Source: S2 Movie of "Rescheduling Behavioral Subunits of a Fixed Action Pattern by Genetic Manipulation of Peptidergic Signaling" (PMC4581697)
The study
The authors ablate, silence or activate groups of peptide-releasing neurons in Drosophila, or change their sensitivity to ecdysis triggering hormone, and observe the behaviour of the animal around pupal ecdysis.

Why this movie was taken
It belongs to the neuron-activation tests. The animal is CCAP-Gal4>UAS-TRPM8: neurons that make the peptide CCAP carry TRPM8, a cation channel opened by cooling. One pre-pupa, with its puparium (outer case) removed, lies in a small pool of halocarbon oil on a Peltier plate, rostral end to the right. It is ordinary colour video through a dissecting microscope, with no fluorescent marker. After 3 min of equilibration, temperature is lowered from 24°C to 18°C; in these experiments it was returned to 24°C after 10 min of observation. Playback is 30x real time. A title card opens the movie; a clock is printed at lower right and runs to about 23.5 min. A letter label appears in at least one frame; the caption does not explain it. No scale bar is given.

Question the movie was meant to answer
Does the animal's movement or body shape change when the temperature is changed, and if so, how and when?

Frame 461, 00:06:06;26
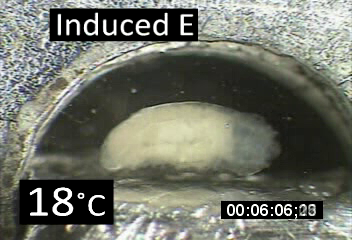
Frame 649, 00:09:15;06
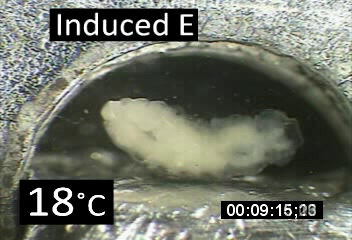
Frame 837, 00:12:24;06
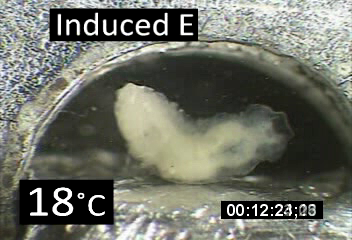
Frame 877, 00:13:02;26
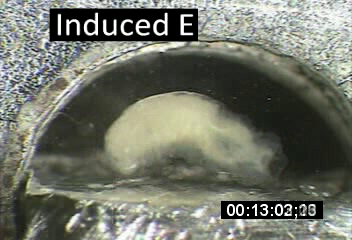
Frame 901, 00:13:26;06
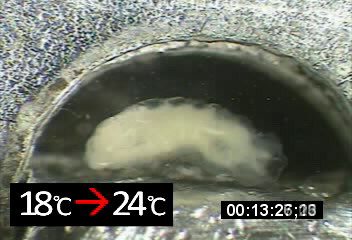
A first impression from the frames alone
Caudal curling marks "Induced E" and "E", while the caudal third often stays straight in "Pre-E". At 18°C the caudal end curls deeply in both directions (frames 461, 731, 774, 837, 877), and it curls again under "E" (frames 1462, 1481). In several strong "Pre-E" bends the fold sits at mid-body or further forward while the caudal third stays straight and pointed (frames 1021, 1075, 1161, 1290). The muscles clearly still work then, so posterior segments seem to be recruited selectively. A possible reading is that CCAP-neuron peptides gate posterior motor neurons, so that caudal curling reports when these neurons are active. Some "Pre-E" arches do curl caudally late (about 17:56 and 20:14), so the distinction is graded.

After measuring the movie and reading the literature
Tail curling goes with moulting swings, not exclusively
In one filmed fly pupa every strong moulting swing curled the tail (12 of 12), but so did 3 of 6 strong bends in the "pre-ecdysis" period after rewarming, which fits the known mixture of two movement programs better than a special switch for tail muscles.

The tail does behave differently between the labelled phases, but it does not mark them cleanly. First, what could not be tested: no neuron or muscle is recorded, CCAP neurons are not silenced after rewarming, no control animal is filmed, and body roll was not measured. The proposed cause is therefore untested here.

What is seen comes from tracking the midline of the one S2 animal. Counting strong mid-body strokes, the tail curls in 8 of 8 under Induced E, 4 of 4 under E and 3 of 6 under Pre-E (p = 0.025). Across five window choices Pre-E gives 3 of 6 to 3 of 8, and p runs from 0.004 to 0.083, so one choice is not significant. In the first 2.3 min of Pre-E the caudal bend is small (s.d. 11 deg, mid-body 27); in Induced E it is 40 and in E 43. Later Pre-E rises to 26, and three of its curls equal those of ecdysis. Two quoted "straight" frames, 1162 and 1291, are moments before the tail curls in the same stroke or soon after.

A second animal, CAMB>TRPM8 in S3, has 9 strong tail bends under Induced E, none in 5.5 min of Pre-E and at least 3 under E. Its Pre-E mid-body bends are weak, so it confirms a quiet tail but not strong mid-body bending with a straight tail.

The ordinary reading is sufficient. The paper defines pre-ecdysis as rolling contractions and ecdysis as swinging, and states that intermittent ecdysis contractions occur after rewarming (red strips in Fig 6B). Muscle imaging elsewhere describes the swing as a full-body, tail-to-head wave. One misfit is that the Pre-E curls here fall late, 4-7 min in, whereas Fig 6B draws the strips early.

A peptide gate on posterior motor neurons is not supported. With CCAP neurons silenced, a published partial swing still compresses the posterior segments and fails to spread forward. The source model has these neurons inhibiting pre-ecdysis and starting ecdysis, with no posterior gate (Fig 7).

Stroke order was the one possible novelty. With the main windows the tail leads in 11 of 12 ecdysis strokes and trails in 3 of 3 curled Pre-E strokes; with adjacent windows Induced E gives 3 first, 2 together and 4 last. The lags are one to four samples. I therefore do not claim an order difference. What remains new is a set of tail-bend numbers from two animals. Faster dorsal video of several rewarmed animals, scoring which segment bends first, would settle the order.

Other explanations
1. CCAP peptides selectively gate posterior motor neurons (first reader). For: tail curling follows activation, and tail is quiet in S3 Pre-E. Against: 3 of 6 strong Pre-E strokes curl fully; with CCAP neurons silenced elsewhere, the one partial swing still compresses A6-A7 and fails to spread forward, and posterior Lifts persist (PMC8331185); CCAP-receptor motor neurons there are grouped by muscle, not as a posterior set. The needed test, posterior motor activity with CCAP neurons on and off in this assay, was not done. About 5%.
2. Phase sampling: straight tails are instants of a stroke. Explains 1162 and 1291. Against: strokes 1024 and 1093 never exceed 22 deg. About 10% as the whole.
3. Body roll or contact with the dish hides curvature. Not measured and cannot be excluded. Against: both bend signs are affected within minutes, and S3 lies in another pose. About 5%.
4. Rewarmed Pre-E contains post-ecdysis-like strokes: the head appears everted, and post-ecdysis waves run front to back. Against: E-labelled swings follow; order not robust. About 10%.
5. Temperature alone. Against: Pre-E and E both follow the return to 24°C and differ. Under 3%, although warming was still in progress during early Pre-E.

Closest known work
Nearest: PMC8331185 (opened). Same: Swing is a posterior-to-anterior full-body wave distinct from pre-ecdysis Lifts and rolling contractions, and sustained swings need CCAP neurons. Differs: intact puparium and silencing, not forced activation and rewarming. Left as new: only tail-bend numbers for rewarmed animals.
PMC8716061 (opened): midline time-space diagrams separate peristaltic, swinging and stretch-compression phases; tail not isolated in the passages read.
PMC5720592 (opened): TrpA1 activation of ETHRA/CCAP neurons ends Phase I and starts swinging; no tail geometry in passages read.
PMC4581697 (source). Kim et al. 2006, cited for the definitions, was not found or opened.

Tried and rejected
Skeleton path and geodesic bands put the tail tip at the wrong corner in deep bends; replaced by contour tip plus Laplace midline. Global lag for E (+51 s) aliases to one stroke period. S3 lags (15-27 s) are unusable because the rostral midline hooks. The claim that the tail robustly leads in ecdysis was withdrawn after a check: adjacent windows do not show it. Body roll not measured. Midline length is confounded by fat moving into the clear rostral end, so no shortening claim is made.

